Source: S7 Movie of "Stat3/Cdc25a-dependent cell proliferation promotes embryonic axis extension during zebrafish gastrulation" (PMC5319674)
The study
The authors made zebrafish stat3 mutants and test what the transcription factor Stat3 does in cell division, cell survival and body-axis formation in the early embryo.

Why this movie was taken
It illustrates how divisions after the midblastula transition (MBT) were followed by manual lineage tracing. Every cell was meant to carry H2B-RFP (red nuclei). At the 8-cell stage one blastomere was injected with membrane-mCherry RNA (red cell outlines, the control clone) and an adjacent one with membrane-EGFP RNA (green cell outlines), with or without stat3-FLAG or cdc25a RNA. The caption says this movie follows the mCherry clone; green outlines are also visible. It does not say whether the embryo is wild type or mutant, or what was co-injected with EGFP. Single panel, one confocal plane from a 100 µm stack, 40x objective. The methods give 2 min between time points; start time and scale are not stated, and no clock is printed.

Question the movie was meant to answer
When do cells of the red-outlined clone divide, and how long is each successive cell cycle?

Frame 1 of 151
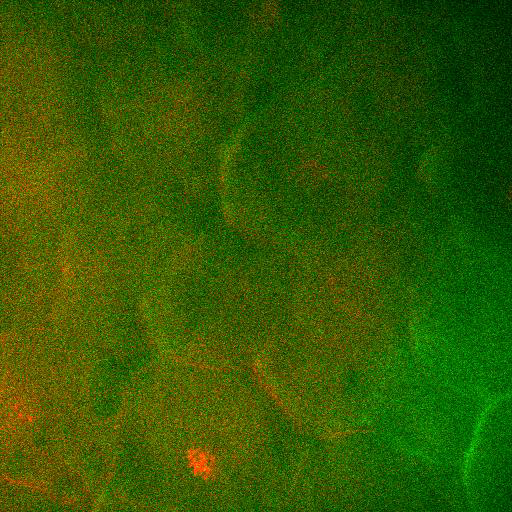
The blastomeres here belong to a zebrafish blastula, whose cells cleave without growing, so each division leaves smaller daughters. From other work, early cleavages run on maternal proteins in near-synchronous cycles of about 15 minutes, alternating S phase and mitosis. Around the midblastula transition, the zygotic genome switches on broadly, Chk1 signalling and loss of Cdc25a restrain Cdk1, and cycles lengthen and lose synchrony. The study asks whether Stat3 helps set that pace, possibly through Cdc25a; this movie follows the mCherry control clone, with H2B-RFP marking chromatin so that each mitosis can be timed. This embryo's genotype is not given.

The cells are still large and few, their rounded borders spanning a sizeable part of the field, which fits a blastula that has divisions ahead; the exact cycle cannot be read. Membrane-mCherry and membrane-EGFP are faint, probably because injected RNA has made little protein so far, though depth also dims them. EGFP is strongest in cells at one side, consistent with a neighbouring clone. One cell holds a compact, ragged H2B-RFP mass, perhaps condensed mitotic chromosomes or a small interphase nucleus; later frames must decide. Most other nuclei are faint or out of plane, and RFP and mCherry share a signal, so only shape separates chromatin from membrane.

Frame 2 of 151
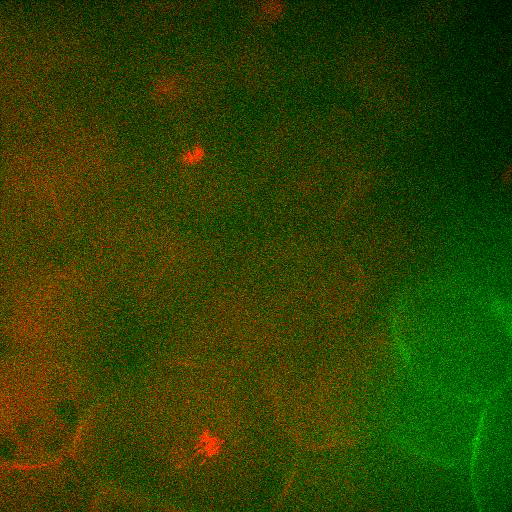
At least one blastomere is now clearly in mitosis. Its H2B-RFP mass has grown spiky, with thin projections like the arms of condensed chromosomes, which supports the mitotic reading of frame 1 over a small interphase nucleus. The mass has not split, so this cell is probably in prometaphase or metaphase, with chromosomes still being captured and aligned by spindle microtubules. If it is the same mass as before, anaphase had not begun over these 2 minutes.

A second cell, some distance away, now has a compact, notched chromatin mass where none was visible, and blurred chromatin sits near it. Condensed chromatin in separate cells would fit the loosely shared timing of cycles around the MBT, but the second mass could equally have moved into the plane. The large rounded borders seen earlier have faded or shifted, probably because cells moved through this single plane; no cleavage furrow can be identified. The membrane-EGFP cells remain grouped at one side, and neither mitotic cell has a clear outline assigning it to the mCherry clone.

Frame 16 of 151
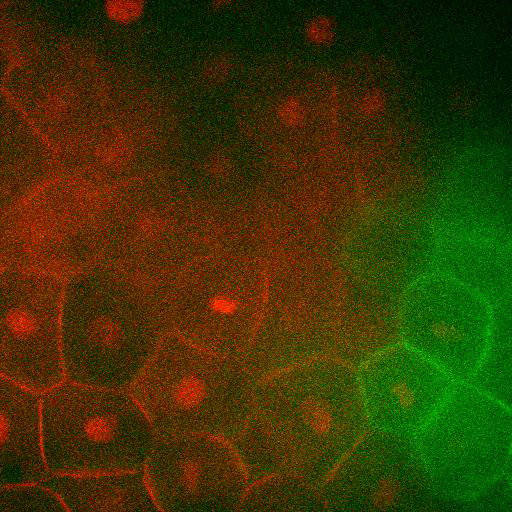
The blastomeres have gone through about one full cell cycle and are re-entering interphase. The spiky mitotic cell of frame 2 was replaced within 2–4 minutes by smaller cells with re-forming nuclei. One of these nuclei swelled, stayed round for about 10 minutes, then condensed again about 18–20 minutes after its mother's mitosis. The second mitotic cell tells the same story: its bar of chromatin rounded into a nucleus and was back in prometaphase about 18 minutes later. This is only a little slower than the roughly 16-minute zebrafish cleavage cycle (PMC4351100).

Synchrony is loose. In this round, chromatin condensed first in cells far from the EGFP clone and reached cells at its border within about 4–6 minutes; EGFP cells were re-forming nuclei last. The bright bar still seen in one cell is probably one set of newly separated chromatids, because a metaphase plate lay near it 6 minutes earlier. From other work, small timing differences across an embryo appear as division waves (PMC8228447).

Cells are now smaller and more numerous in this plane, as growth-free cleavage predicts. Sharper membrane-mCherry outlines probably reflect continued translation of injected RNA. Membrane-EGFP cells also carry H2B-RFP nuclei, though dimmer.

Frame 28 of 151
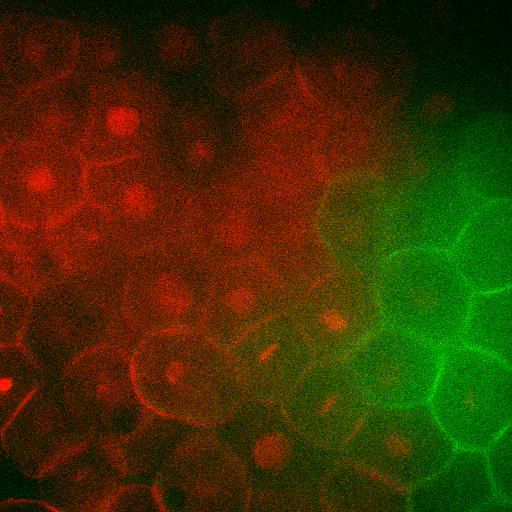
The blastomeres have gone through another interphase and entered a new round of mitosis, with timing staggered across the tissue. Nuclei swelled over about 8 minutes, consistent with nuclear import and DNA replication, then lost their round edges. Two mCherry-outlined cells whose nuclei were re-forming near the start of this interval had condensed chromatin or a plate again about 20–22 minutes after their birth, so the cycle has lengthened slightly at most in these cells.

A plate formed by 14 minutes in a cell far from the EGFP clone, others followed within about 6 minutes both at the far edge and beside the clone, and an EGFP cell now holds a small star-shaped mass. The far-before-EGFP order repeats that of the previous round, which favours timing inherited from earlier divisions, although the cells overlap too much in time to call it a clean wave.

Not every cell kept pace. One clone cell near the border has held a round, uncondensed nucleus for about 18 minutes while its neighbours divided. This is an early sign that cycles are diverging between cells. A single plane still prevents assigning most daughters to their mothers.

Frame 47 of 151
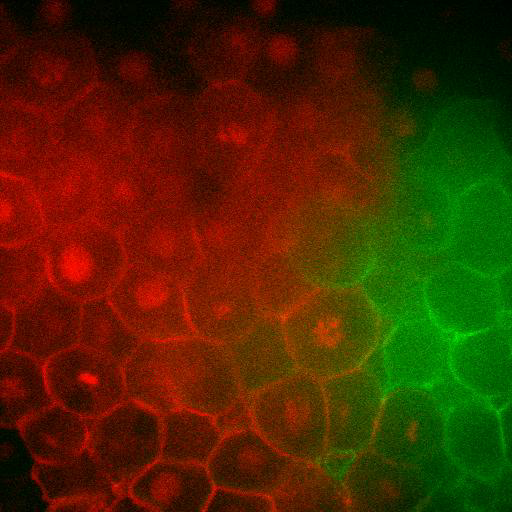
The cycle is now clearly longer, mainly through a longer interphase. One mCherry cell far from the EGFP clone can be followed from birth, about 2 minutes before this interval, to its own division: it kept an intact nucleus until about 80 minutes, rounded up around a metaphase plate by 84 minutes, and was cleaving into two cells at 90 minutes, a cycle of about 38 minutes. Its neighbour is probably similar, with about 34 minutes between a plate seen near 46 minutes and anaphase at 82 minutes, though it was indistinct for a few minutes in between. Earlier cycles took about 18–22 minutes.

Mitosis itself is still quick. The neighbour went from condensed chromatin through plate and anaphase to two separate cells in about 8 minutes.

Cells next to the EGFP clone divide out of step with one another. One condensed its chromosomes at 62–66 minutes, another at 84 minutes and had cleaved by 90 minutes, and a third only now shows a star-shaped, prometaphase-like mass, about 38 minutes after telophase-like chromatin lay in the same place. Slower replication and checkpoint activity through Chk1, with added gap phases, are reported in zebrafish at this transition (PMC8228447), but neither is visible here.

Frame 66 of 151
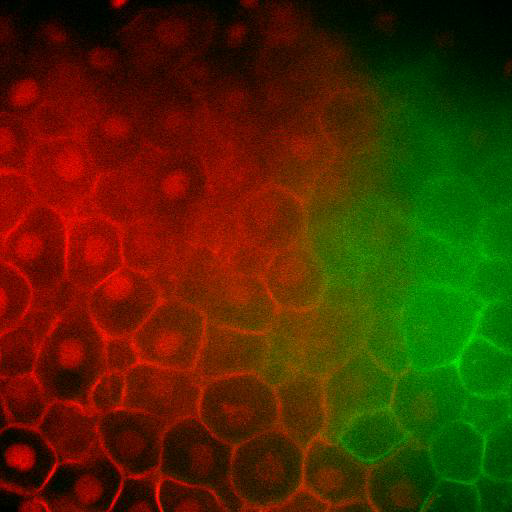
The mCherry clone is now spending most of its time in interphase, and a known lineage shows it. One daughter of the clone cell that cleaved at 90 minutes re-formed a round nucleus within about 4–6 minutes and has kept it intact since. At 40 minutes old it has already outlasted its mother's whole 38-minute cycle. Its sister, at the tissue edge, also keeps a bright, intact nucleus.

Mitosis has become scattered: unlabelled cells beyond the clone separated anaphase plates at about 112 and 122 minutes, and one clone cell condensed at about 108–112 minutes. Now two touching clone cells both hold irregular, prometaphase-like chromatin, having entered mitosis within about 2 minutes of each other, while the cells around them stay in interphase. One of the pair can be traced back to a division at about 68 minutes, so its interphase lasted roughly 60 minutes. Synchrony is probably lost across the tissue first but kept locally, perhaps between close relatives; the pair's kinship is not shown.

An EGFP-outlined cell has stayed wedged among mCherry cells for about 20 minutes, suggesting local mixing at the clone border.

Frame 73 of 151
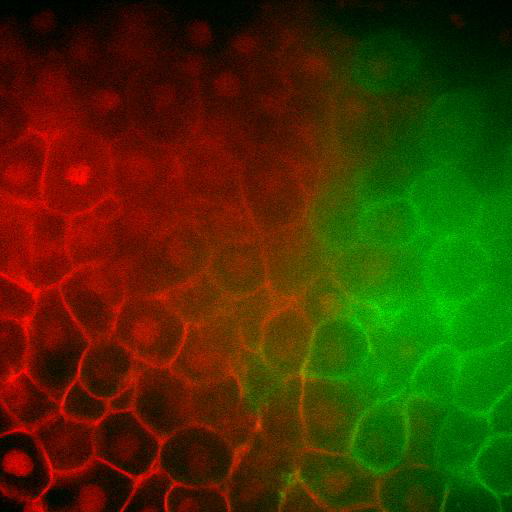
Clone cells continue to divide a few at a time, while most of their neighbours stay in interphase. The touching pair that was in prometaphase 14 minutes ago left mitosis quickly. In one, the chromatin looked ring-like 2 minutes later, and a smaller profile had replaced the cell by 134 minutes. That cell probably gives a full cycle of about 66 minutes, since its birth was near 68 minutes. The other briefly held a faint plate and its large outline was gone within 6 minutes. Both probably divided, although no furrow or daughter nuclei were resolved and they may have partly left the plane.

Another mCherry cell, far from the EGFP border, has just entered mitosis: its round H2B-RFP nucleus became a compact, irregular mass within about 2 minutes, as expected from abrupt Cdk1 activation. By contrast, the two sisters born at 90 minutes still have uncondensed nuclei, so their interphase has reached about 50 minutes.

EGFP-outlined cells now contact mCherry cells at more points, suggesting continued intermingling, though deeper cells entering the plane could contribute.

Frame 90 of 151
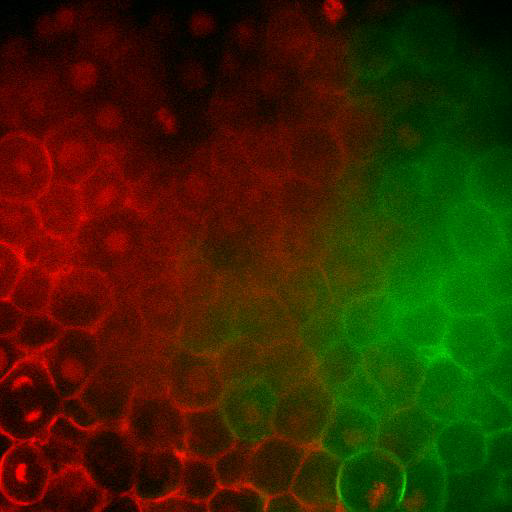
The cycle has roughly doubled again in one traced lineage. The clone daughter born at 90 minutes kept a round nucleus, condensed it at about 158–160 minutes, separated its chromatids at 162 minutes and was two cells by 164 minutes, a full cycle of about 72 minutes against its mother's 38. Its sister at the tissue edge reached metaphase at almost the same time, so sisters stay closely matched even though the clone as a whole is out of step.

Mitosis stays brief, so the extra time is interphase. The divided cell's daughters had compact chromatin and a cleared furrow within 2 minutes of anaphase, and one had a round nucleus by 170 minutes. Another clone cell kept its nucleus for 16 minutes, held condensed chromatin for about 8 minutes, then gave way to smaller profiles. A third had a round nucleus 12 minutes ago, condensed by 6 minutes ago, and now holds two parallel masses inside one undivided outline: anaphase, with cohesin presumably cleaved and cytokinesis still to come. The cell just entering mitosis last time probably divided too.

An EGFP-outlined cell now holds condensed, unsegregated chromosomes, while many neighbours stay in interphase. Another remains surrounded by mCherry cells, supporting clone mixing.

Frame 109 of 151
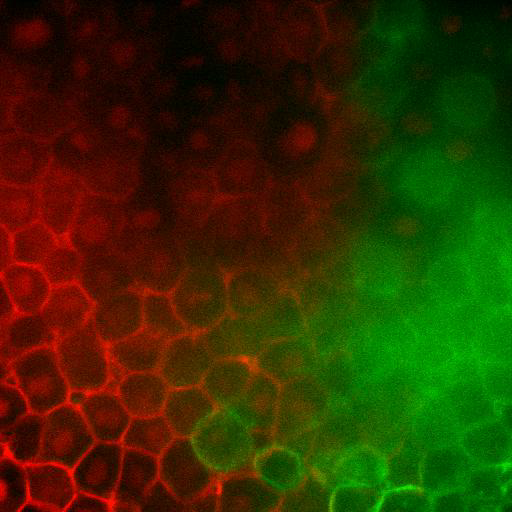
Interphase continues to stretch. One mCherry clone cell keeps a round, uncondensed H2B-RFP nucleus for all 38 minutes; it is a daughter of the lineage cell that divided at about 163 minutes, so it is now about 52 minutes old. Its nucleus enlarged over the first 20 minutes or so, as import and replication would produce. Slower replication or added G2 could hold it there, but H2B cannot distinguish them.

Mitosis stays quick. The anaphase cell beside it had a finished furrow within 2 minutes, and round nuclei followed. A rounded clone cell with irregular chromatin gave way to smaller profiles. Near the EGFP border, a cell that probably had a round nucleus 6 minutes ago holds a faint bar, likely a metaphase plate. An EGFP cell among the mCherry cells condensed its chromatin about 6 minutes ago and is probably dividing.

One cell without visible membrane label entered this area with two round chromatin lobes side by side in one dark cytoplasm for about 14 minutes; they now overlap as one large mass. It may be binucleate after failed cytokinesis, though two stacked cells could mimic this.

Clone cells look more polygonal and closely packed, perhaps because fewer are rounded for mitosis or adhesion is rising.

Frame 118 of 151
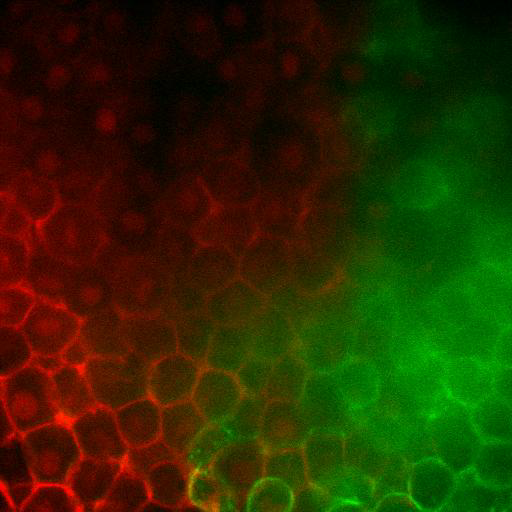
The faint bar near the EGFP border was probably a metaphase plate: within 4 minutes a compact H2B-RFP mass lay toward one side of that cell, and about 2 minutes later two smaller mCherry-outlined profiles filled its place. Segregation and cleavage thus still take only minutes, although the partner chromatin mass was not clearly resolved.

Most clone cells remained in interphase. Two adjacent cells far from the border kept round, uncondensed nuclei for all 18 minutes. One is the daughter born at about 163 minutes; at about 70 minutes old it has now nearly matched its mother's whole 72-minute cycle without condensing.

Divisions are still staggered around them. A large, rounded clone cell showed faint, elongated chromatin about 4 minutes ago, and a smaller profile has now replaced it. Farther from the border another cell held a plate 2 minutes ago, which has faded, so both probably divided or left the plane.

The clone cells also pack more tightly at one multicellular junction, where a small profile or gap narrows and membrane-mCherry concentrates, perhaps through strengthening adhesion. One EGFP cell, smaller since its probable division, shrinks to a speckled profile, probably as the plane grazes its surface; this is not evidence of death.

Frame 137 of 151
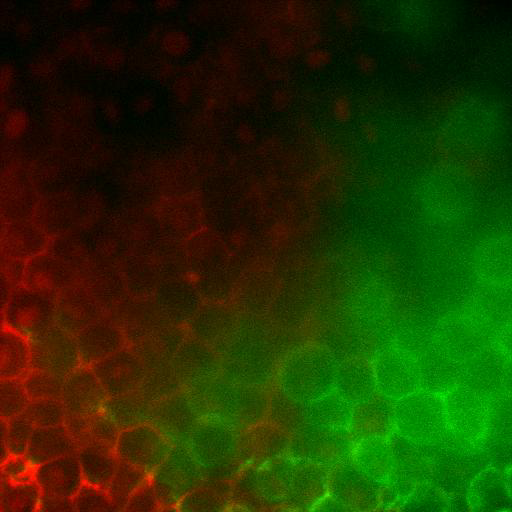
The lineage that has been in interphase longest now enters mitosis. The clone daughter born at about 163 minutes dimmed as its nucleus left the plane, but its outline stayed in place. At 258–260 minutes that outline held a compact, ragged H2B-RFP mass, and 2 minutes later only a short bar in a rounder profile. If it is the same cell, as its unbroken outline suggests, its cycle lasted about 96 minutes, against 72 for its mother. Anaphase was not caught, and smaller profiles then crowd the site.

Two neighbouring clone cells condensed at about 250–252 minutes, and smaller profiles replaced them by 256 minutes, at least one with compact chromatin. Divisions are therefore clustered locally while cells elsewhere stay in interphase. Another clone cell kept an uncondensed nucleus for at least 6 minutes; its chromatin now looks lopsided, possibly from early condensation.

The clones still intermingle. Deep in the mCherry clone an EGFP cell appeared as a speck, became a small outline with a ragged edge within 4 minutes and a fuller one over about 14, then blurred while staying put. It probably moved through the plane from another layer. From other work, deep cells intercalate radially in both directions during epiboly (PMC3744077), but the stage is not given here.

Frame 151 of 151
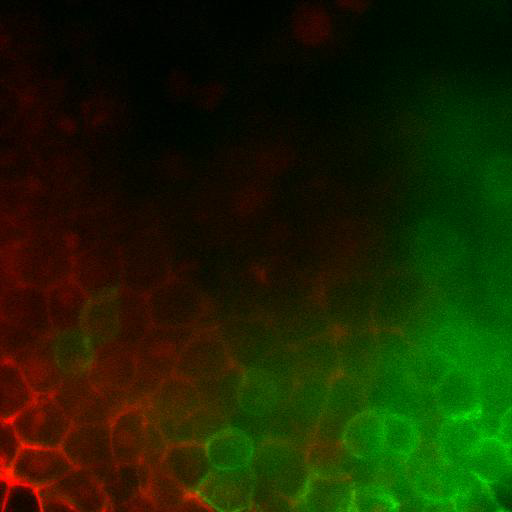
The clones keep mixing while most mCherry cells with visible nuclei remain in interphase. Two clone cells held round, uncondensed H2B-RFP nuclei for about 14 minutes, and the lopsided nucleus in the last note stayed uncondensed for at least 10 minutes, so its shape was probably not early condensation.

Mitosis is still brief where it can be staged. In a cell without visible membrane label, a round nucleus became a compact, irregular mass at about 288–292 minutes and a short bar by 294–296 minutes, then faded from the plane.

Among the mCherry cells, the EGFP cell seen earlier kept its place and regained a clear outline, and a second appeared against it about 10 minutes later, sharing a bright contact. These could be sisters, but the first cell did not visibly shrink and no anaphase or furrow was seen, so the second probably entered the plane. This favours three-dimensional intermingling, perhaps by intercalation.

Overall, cycles in the mCherry clone went from about 18–22 minutes to about 38, then about 66–72, and probably about 96 minutes, while mitosis stayed at several minutes. That fits post-MBT lengthening of interphase. These values come from a few traced cells in one plane, and Stat3's role cannot be judged from this movie.

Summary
The zebrafish blastomeres divide without growing, using maternal supplies, so each round leaves smaller cells. H2B-RFP shows chromatin condensing, segregating and re-forming round nuclei; membrane-mCherry and membrane-EGFP outline neighbouring clones. Times count from frame 1 at 2 min per frame.

Over the first 50 min, mitoses recurred about 18–22 min apart in loose synchrony, with cells far from the EGFP clone leading and EGFP cells last in two successive rounds. Interphase then lengthened step by step while mitosis stayed at several minutes, and cells across the clone fell out of step. Sisters and some touching neighbours still divided within minutes of each other.

This fits post-MBT lengthening. In other work, zebrafish S phase lengthens, gap phases appear and the DNA checkpoint becomes active at this stage (PMC8228447), but none of these is visible here. The clones mixed meanwhile, and by 300 min EGFP cells lay among mCherry cells, probably through cell rearrangement that included movement between layers.

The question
Largely answered for a few cells. One clone lineage links successive divisions: a cell born at about 52 min divided at 90 min (38 min); its daughter divided at about 162 min (72 min), with its sister reaching metaphase within about 2 min; a granddaughter probably reached metaphase at about 260 min (about 96 min), though its nucleus was out of plane for the last part. Before that, cells took about 18–20 min (first mitoses to about 22–24 min) and 20–22 min (to about 46 min). Other cells agree: about 34 min between mitoses at about 46 and 82 min, and about 66 min from 68 to 134 min.

Cell size supports the links. Rounded mitotic cells of the lineage shrank to about 0.77 and then about 0.73 of the previous diameter; halving volume once predicts 0.79. The 66-min cell also shrank to 0.77 of its mother's diameter. Missed divisions are therefore unlikely, although one plane need not cut each cell at its widest point.

The sample is small, and biased to cells that stayed in plane. Genotype is unknown, and no matched EGFP cycle was traced, so Stat3's role cannot be judged.

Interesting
1. EGFP cells among polygonal mCherry cells often look round (frames 109 and 151). They may adhere less or have higher cortical tension, perhaps from co-injected RNA. Mixing is fairly certain; a shape difference is tentative, since sectioning or mitosis could mimic it. Swap the labels, inject EGFP alone, and measure shape and E-cadherin in three dimensions.

2. Division timing seems to be kept between relatives after it is lost across the tissue: two sisters divided within about 2 min after a 72-min cycle, and touching pairs or trios entered mitosis together (frames 65–66 and 126–131). Shared inherited size or Cdk1 regulators could explain this, as could local signalling. Confidence is moderate for the sisters, low for the groups, whose kinship is unknown. Compare sister, cousin and unrelated neighbour intervals in full stacks.

3. A cell without visible membrane label carried two round chromatin lobes in one dark cytoplasm at frames 98–105, merging into one large mass by frame 109. It may be binucleate after failed cytokinesis, as reported in rab25 mutant enveloping-layer cells (PMC8034978), or two overlapping nuclei. Confidence is low. Check with a full stack, a ubiquitous membrane marker and a DNA-content stain.

